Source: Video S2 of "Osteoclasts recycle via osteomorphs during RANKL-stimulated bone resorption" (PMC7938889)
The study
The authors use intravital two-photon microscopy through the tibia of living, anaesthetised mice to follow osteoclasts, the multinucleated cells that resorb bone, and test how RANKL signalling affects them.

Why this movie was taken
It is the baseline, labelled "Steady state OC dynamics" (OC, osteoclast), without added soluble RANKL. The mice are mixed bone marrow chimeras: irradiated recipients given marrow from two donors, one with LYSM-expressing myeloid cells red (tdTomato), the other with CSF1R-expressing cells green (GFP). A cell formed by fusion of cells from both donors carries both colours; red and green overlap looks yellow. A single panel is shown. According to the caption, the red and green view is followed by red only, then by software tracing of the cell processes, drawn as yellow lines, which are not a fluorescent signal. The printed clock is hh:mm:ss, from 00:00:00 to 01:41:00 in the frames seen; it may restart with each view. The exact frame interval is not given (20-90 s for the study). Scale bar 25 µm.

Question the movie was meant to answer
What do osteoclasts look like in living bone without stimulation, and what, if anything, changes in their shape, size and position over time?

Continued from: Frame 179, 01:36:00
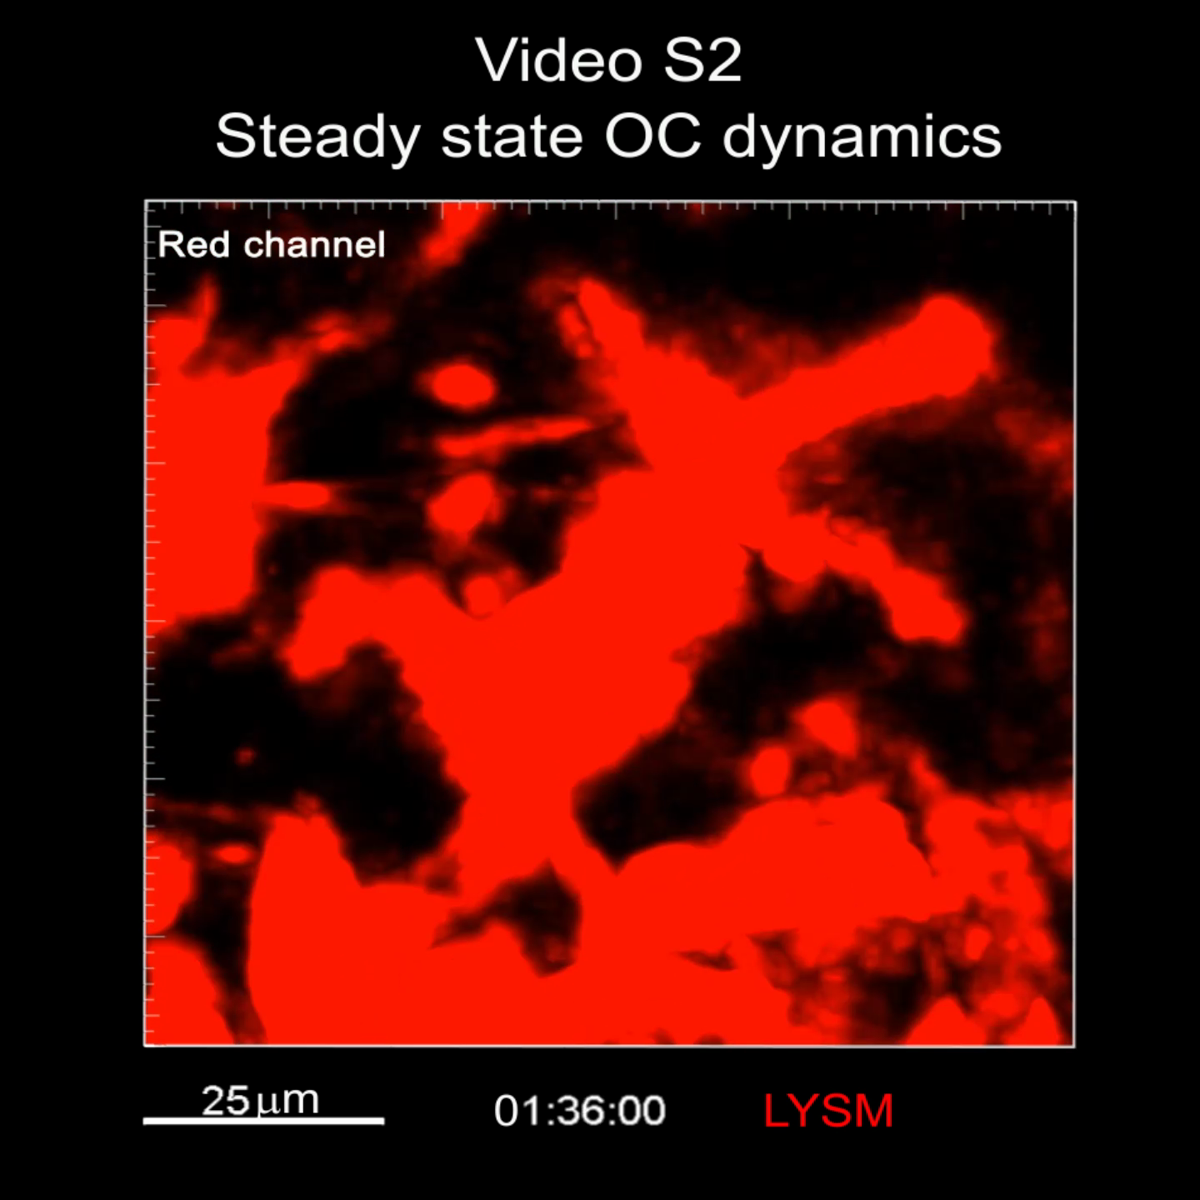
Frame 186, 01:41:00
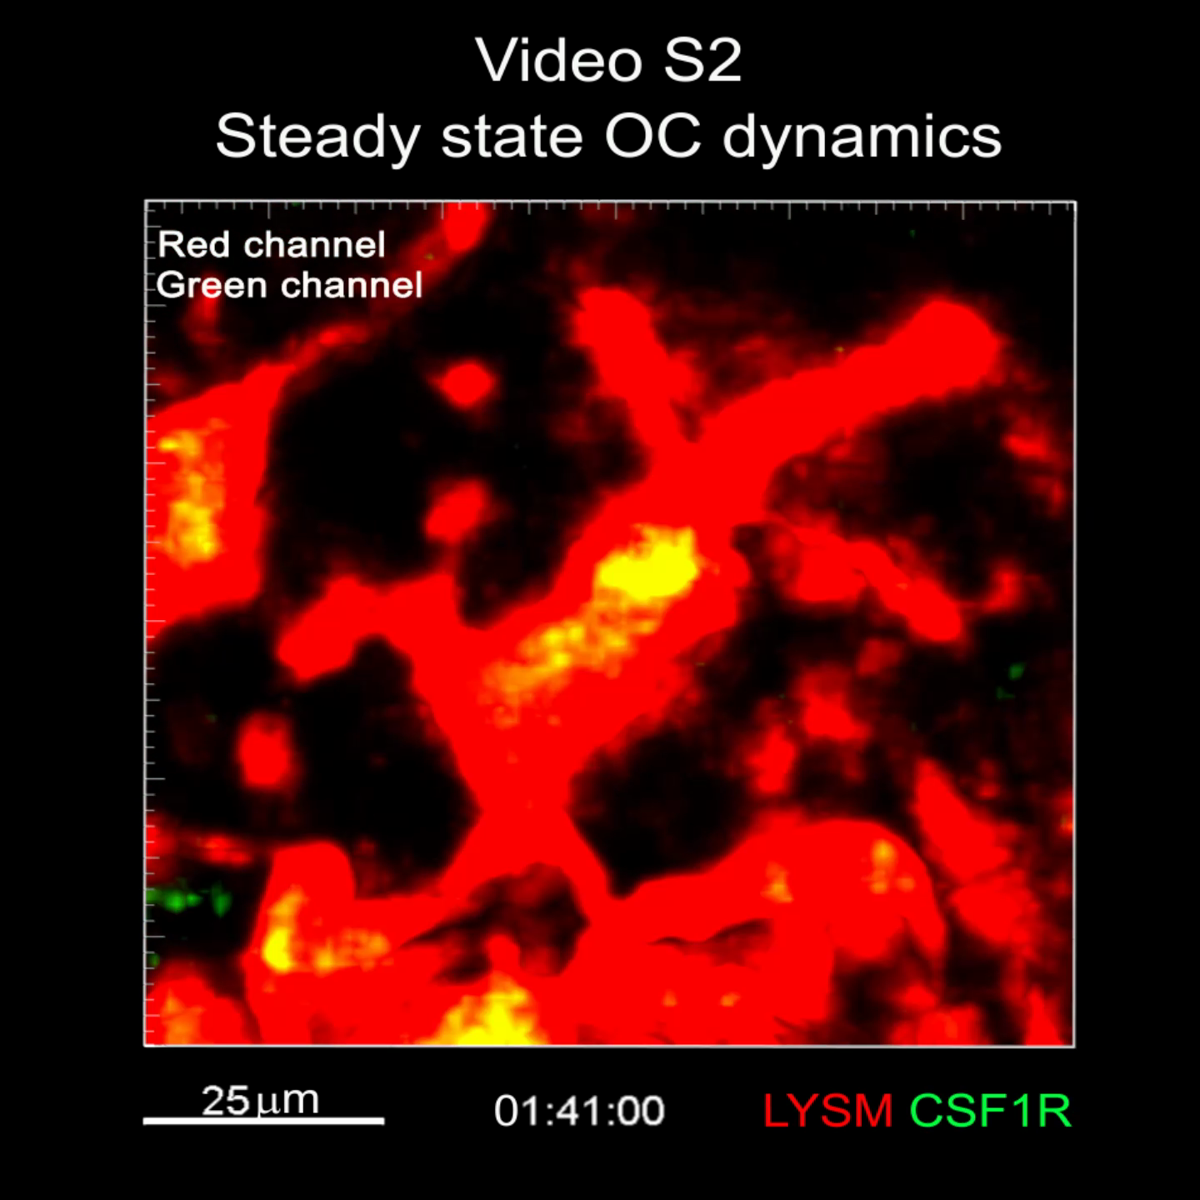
The central osteoclast ends the series in place and still carries both donor labels. CSF1R-GFP is simply shown again, so its return is not new expression. It is bright in a patch about 10 µm across in the upper body, with a fainter trail toward the stem, and also marks neighbours and the lower network. This fits lasting mixed-donor cells, though GFP missing from the arms means an overlying cell is not excluded. Scattered GFP-only spots are probably parts of macrophages or monocytes from the GFP donor.

The side arm's neck stays broad and attached. The stem eases back only slightly, to about 10 µm, while the curved arm's base dims at 01:38 and partly recovers. Beyond the lower network, the granular signal gives way to spindle-shaped bodies across a clear gap by 01:39, making fragments from osteoclast death less likely. Many of these changes fall together between 01:37 and 01:39, so settling of the tissue or a shift of the imaged volume probably contributes. A small LYSM-positive cell also appears below the side arm, probably a passing leukocyte.

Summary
Osteoclasts form by fusion of monocyte-lineage precursors under M-CSF and RANKL, and are known to hold onto bone through integrin-based adhesions while actin remodels their edges. Here, large branched osteoclasts carry both LYSM-tdTomato and CSF1R-GFP at 00:00 and 01:41, which fits mixed-donor fusion, although the view is a maximum intensity projection and an overlying cell is not excluded. The central osteoclast keeps its body and main arms in place for 101 minutes while its edges change. Its curved arm slims from about 8 to 4 µm by 00:12. Its side arm shortens by roughly 6 µm over the first 35 minutes and re-extends by only about 2 µm; its neck narrows to 4 µm at 00:34, refills to about 6 µm by 00:56, narrows to about 3 µm at 01:16-01:18 and 01:24, and is about 7 µm at 01:34, never parting. The upper arm becomes two-lobed by 00:58, then tapers by 01:15. The far end of the lower network parts and rejoins repeatedly (apart around 00:47-00:51, 01:02, 01:19-01:22, 01:32-01:34 and 01:38-01:41). Small LYSM-positive cells, probably neutrophils or monocytes, move among them, one covering about 17 µm between 01:26 and 01:28. A one-step shift of the whole view between 00:30 and 00:31, and tissue motion near 01:36, probably account for some arm changes.

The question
Unstimulated osteoclasts are large, branched, apparently interconnected cells that stay anchored while their arms remodel locally, in part reversibly. The movie answers this clearly for position and general shape: the central body occupies the same place throughout, and the authors' tracing follows the same five processes from start to end, with a total length that changes by less than about 10%. It answers only partly for size: the span of roughly 80 µm shows no sustained growth or shrinkage, but volume cannot be judged from one saturated projection. No fusion or lasting fission of the central cell is demonstrated, though neither is excluded among neighbours. Resorption is not reported by these markers; in other intravital work resorbing osteoclasts adhere firmly and non-resorbing ones move along bone (PMC6443987), so anchoring is compatible with resorption but does not show it. With no RANKL-treated comparison here, the movie is a baseline only.

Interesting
1. The side arm constricts and refills repeatedly without shedding (neck about 4 µm at 00:34, 6 µm at 00:56, 3 µm at 01:24, 7 µm at 01:34). This could be local actomyosin contraction that stops short of fission. I am moderately confident in the shape change, less in its cause, because the whole arm sometimes dims and movement in depth may contribute. Unsaturated volumetric imaging with an F-actin reporter and myosin inhibition would test it.

2. CSF1R-GFP occupies similar patches in the central osteoclast and its left neighbour at 00:00 and 01:41. These could mark thick perinuclear cytoplasm, restricted GFP mixing or an overlying cell. The persistence is fairly clear, though only the start and end show GFP; the cause is uncertain. Nuclear labels, three-dimensional imaging and photobleaching of GFP would separate these.

3. Two compact LYSM-positive cells beside the central osteoclast stay within about 5 µm of their starting places for the whole movie, and two more above the lower network hold their place from about 01:04 to 01:41, while other small cells come and go. They could be resident macrophages or waiting osteoclast precursors. I am fairly sure they stay, but identity is a guess. Photoconversion with longer tracking, plus RANK and macrophage markers, would test whether they later fuse.

